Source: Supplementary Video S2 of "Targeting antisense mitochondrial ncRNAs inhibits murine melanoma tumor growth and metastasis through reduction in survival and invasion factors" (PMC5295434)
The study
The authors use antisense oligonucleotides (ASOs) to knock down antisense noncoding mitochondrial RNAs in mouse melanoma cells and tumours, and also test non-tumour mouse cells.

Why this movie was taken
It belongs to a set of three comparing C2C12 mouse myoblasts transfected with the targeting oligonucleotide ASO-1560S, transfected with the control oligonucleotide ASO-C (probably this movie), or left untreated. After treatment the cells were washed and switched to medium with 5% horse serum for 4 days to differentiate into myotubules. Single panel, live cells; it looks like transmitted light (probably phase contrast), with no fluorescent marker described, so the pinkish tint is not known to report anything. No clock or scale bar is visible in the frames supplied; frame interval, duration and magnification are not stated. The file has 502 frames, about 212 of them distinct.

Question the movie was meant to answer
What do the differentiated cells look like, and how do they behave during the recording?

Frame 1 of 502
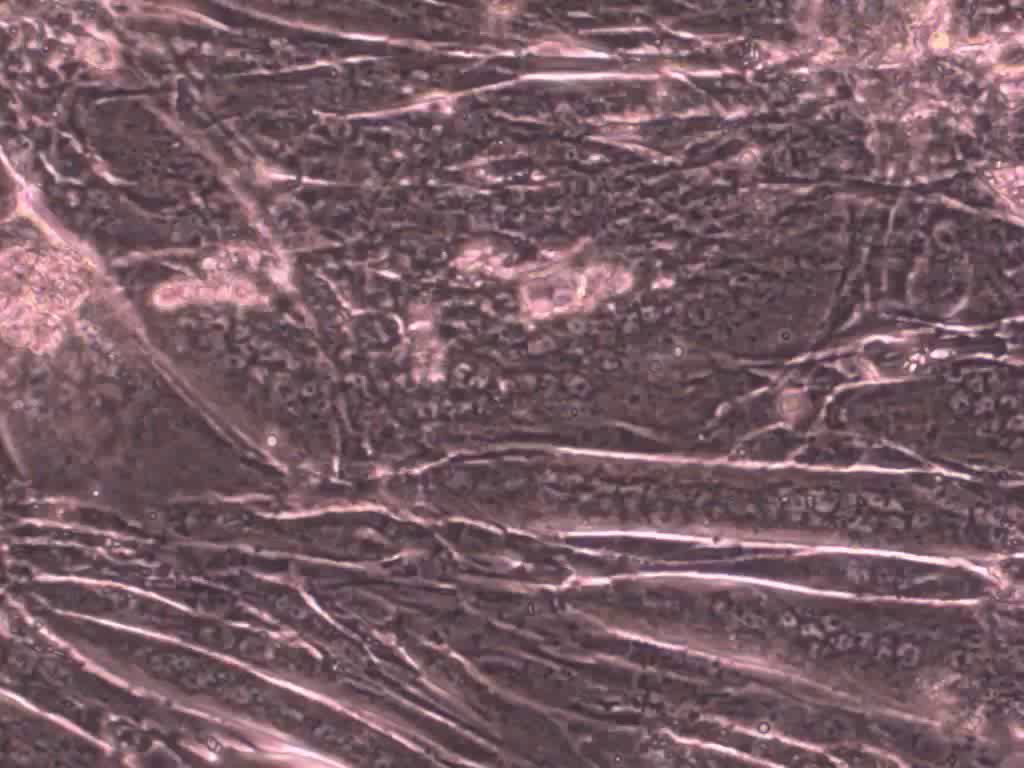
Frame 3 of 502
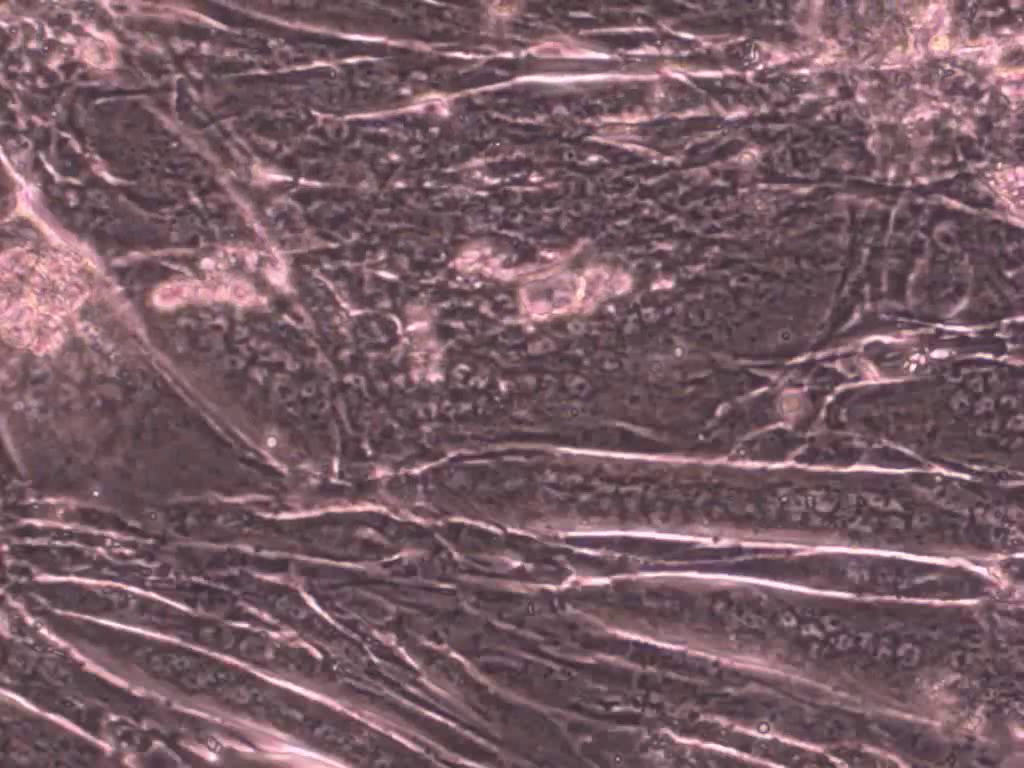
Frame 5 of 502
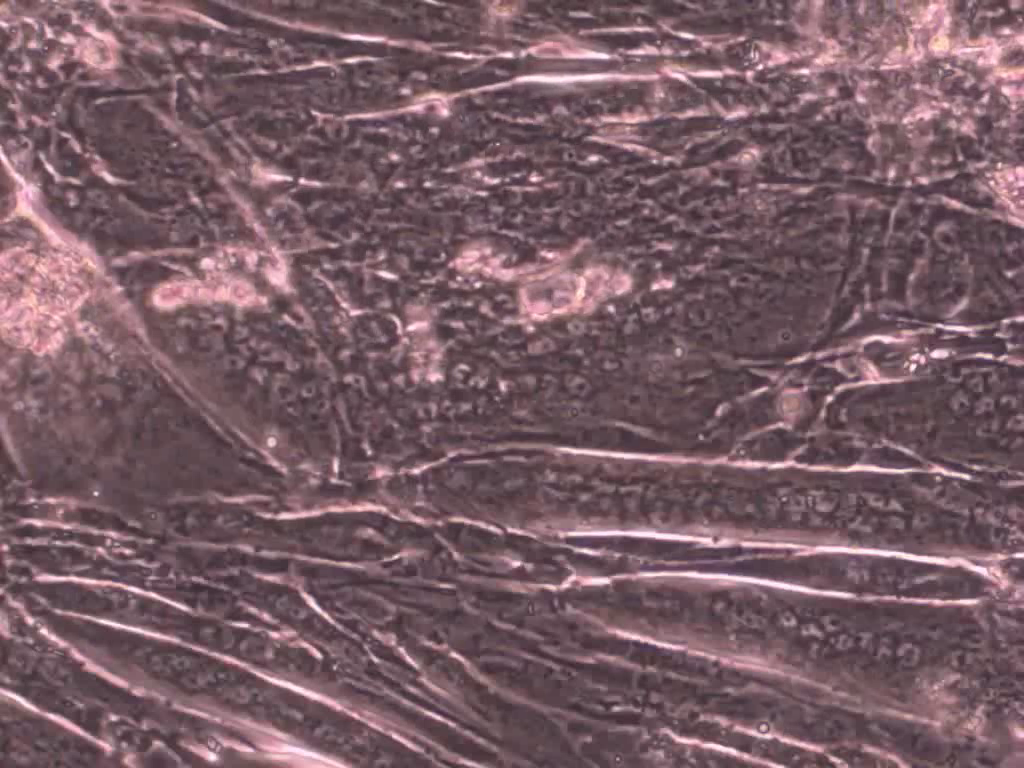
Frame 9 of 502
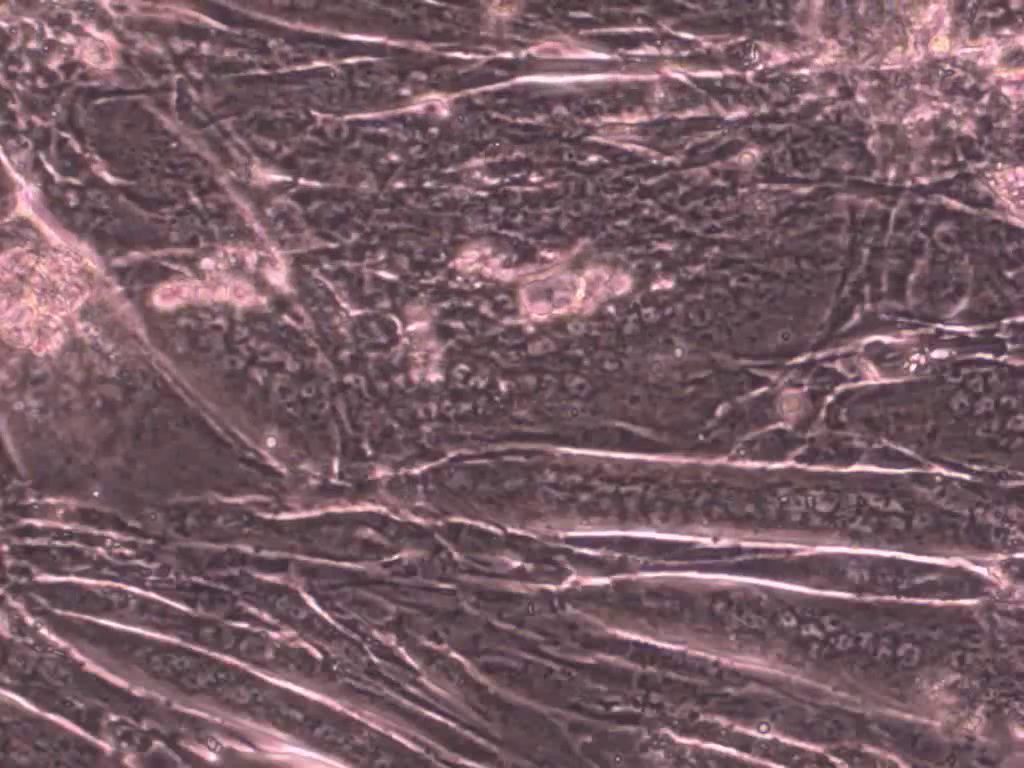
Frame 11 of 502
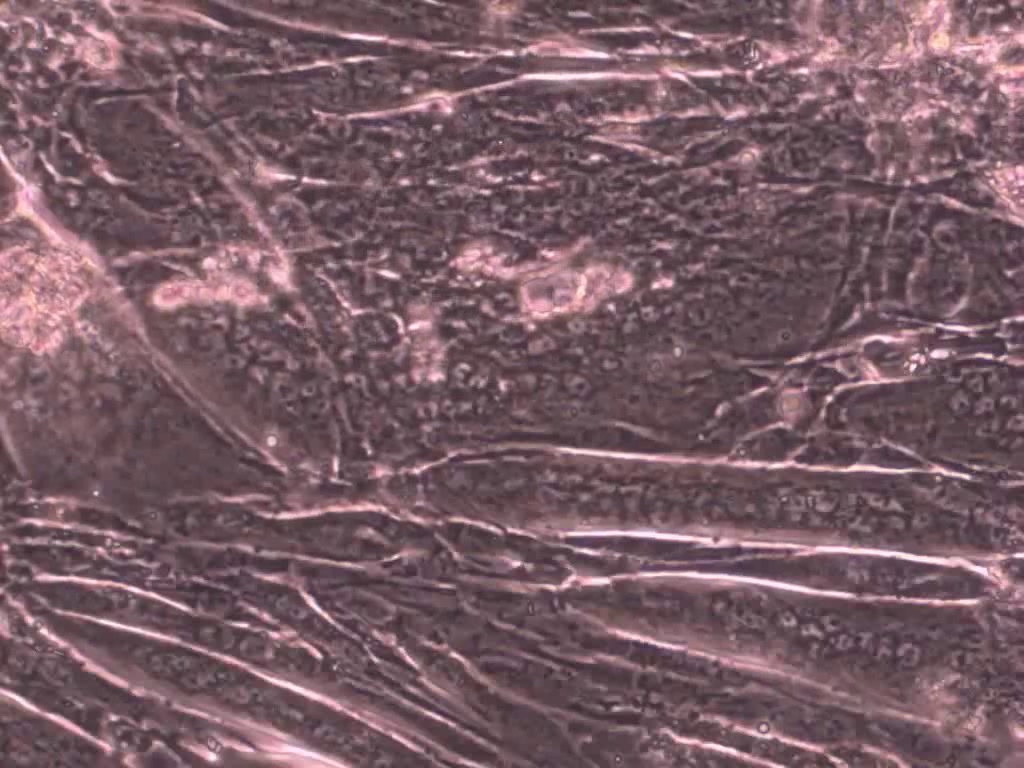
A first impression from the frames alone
One branched cell steadily loses a thick bright band and reveals an oval body while its outline stays fixed. Seen: in the kymograph the bright band thins smoothly from its inner side toward a fixed outer edge, mostly by about frame 260 to 350, then almost stops. The neighbouring edges stay sharp and in place, so a general focus drift is unlikely. The fade shows no obvious steps at the beats. The background does not explain it. Inference: a thick fold or bleb may be flattening over the cell body, a vacuole may be swelling or clearing, or cytoplasm may be draining from a thickened process. It is one slow, one-way event during a recording of about 50 twitches. If the movie plays in real time, the change would take only seconds, which suits fluid or membrane movement better than crawling. The frame interval is not given, so that point is conditional.

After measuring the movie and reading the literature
Dark oval in one cell rounds out once
Beside twitching muscle tubes, one small branched unfused cell slowly loses a bright wedge at one corner as the dark oval next to it rounds out, inside an outer outline that barely moves; it was seen once and is probably an ordinary local shape change.

This is one event in one cell of one movie, and its cause cannot be tested here: there is no dye, focus series, scale or clock. The two companion movies pan too often to look for a repeat.

In a dish of regularly twitching mouse muscle tubes, a small branched unfused cell lies between two tubes. At the start a dark oval in it is cut off at its lower left by a bright wedge. By the end the wedge has nearly gone and the oval is rounder.

The change is real. Band brightness falls from 172 to about 130 by frame 300 and to 126 at the end, while four nearby structures stay flat. Neighbours shift by at most 0.3 pixel. It is the strongest lasting change in the field. It spans about 27 of 49 beats, without steps at beats.

It is more than a fade. Two thin ridges separate and dim, the dark line outside them moves outward, and the strip at the outer edge brightens. The oval's left inner edge moves from about 20 to 28 pixels from a fixed centre, whereas the cell's outer edge moves less than one pixel. The first reader's fixed outline is therefore right for the outer edge.

My reading is ordinary local remodelling: a compartment or thin region rounds out as a fold or thicker wedge flattens. Several results limit it. Brightness is not conserved: the wedge and edge together fall from 136.9 to 127.4, far more than the frame mean. Dark area grows only 6-17%, with early dips at two thresholds, so swelling alone is weakly supported. One nearby arc loses a little sharpness, so a very local focus effect is not fully excluded. Rotation is unlikely, because the bar inside the oval stays put. Whether the oval is a vacuole, cell body or gap remains open.

Timing is inferred. Panning blur in the companions suggests live recording, which would make the change about ten seconds long, but no interval was found.

The paper says only that tubes look and contract normally. Supplementary Figure S3 and Figures 1 and 2 do not show the event. The nearest paper I opened describes openings widening to a limit in toxin-treated endothelial cells; vacuole expansion is also known elsewhere. What is left as new is only the setting, so I score it low.

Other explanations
1. Focus drift or settling (0.05). For: phase contrast is focus sensitive; the upper arc loses a little sharpness (47 to 44) and frame brightness falls 0.8. Against: nearby granules, round cell and tube edge keep brightness, sharpness and position, and the ridges move sideways. A very local change of height cannot be excluded without a z-stack.
2. Compression or duplicated frames (0.03). For: 202 of 501 frame steps are near duplicates; blocks are visible. Against: a smooth one-way course over 27 beats with coherent edge motion, which survives using relaxed-phase medians without frames 314-333.
3. Debris passing over the cell (0.04). For: a blurred clump drifts through the lower right. Against: nothing enters or leaves here, and ridges deform in place.
4. Rotation or shift of a nucleus or cell body (0.05, counted among the real changes). For: the upper-left inner edge moves in about 2 px. Against: the internal bar moves at most 0.2 px, no more than the neighbouring granules (0.3), and keeps correlation 0.97-0.98.
5. Driven by twitches. Against: no beat steps. Slow creep from repeated pulling is untested.

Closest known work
Nearest opened: PMC5490010 (passages), transcellular tunnels in toxin-treated endothelium. Same: in an adherent cell a rounded opening widens and stops at a limiting size; after laser cutting the widening takes seconds. Differs: toxin treatment, endothelium, openings reaching about 10 um radius, reclosing.
PMC9944300 (opened, passages): giant vacuoles as inverse blebs, growing to a target size and stopping. Differs: pressure driven, minutes, endothelium, modelled.
PMC11542918 (opened, passages): vacuoles enlarge and merge into one. Differs: suspended epithelial cells with an actin drug, hours.
PMC10959525 and PMC13083957 (abstract openings only): endothelial tunnels; bleb expansion.
Left as new: only the setting, one unfused cell among twitching C2C12 tubes. Searches match only titles and abstracts, so absence is weak evidence.

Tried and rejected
Second event: other top-ranked sites in the difference map were viewed: a small ring at a tube edge, an image-border clump and vague patches, none with this form. The moving signal at lower right is a passing blurred clump; it shows that the method detects slow change.
Companion movies as a null: failed because of panning.
Conservation of brightness: tested, came out against simple redistribution.
Rotation: tested with the internal bar, not supported.
Beat steps: tested, not found.
The 165-degree ray was unstable near threshold and not used. The left neighbouring compartment also changes slightly (correlation to 0.946), so the change is not strictly confined to the wedge.
My earlier wording that the outline is "only nearly fixed" because the oval's edge moves mixed inner and outer edges; a check separates them.
Speeds in micrometres per second were dropped for lack of scale and clock.

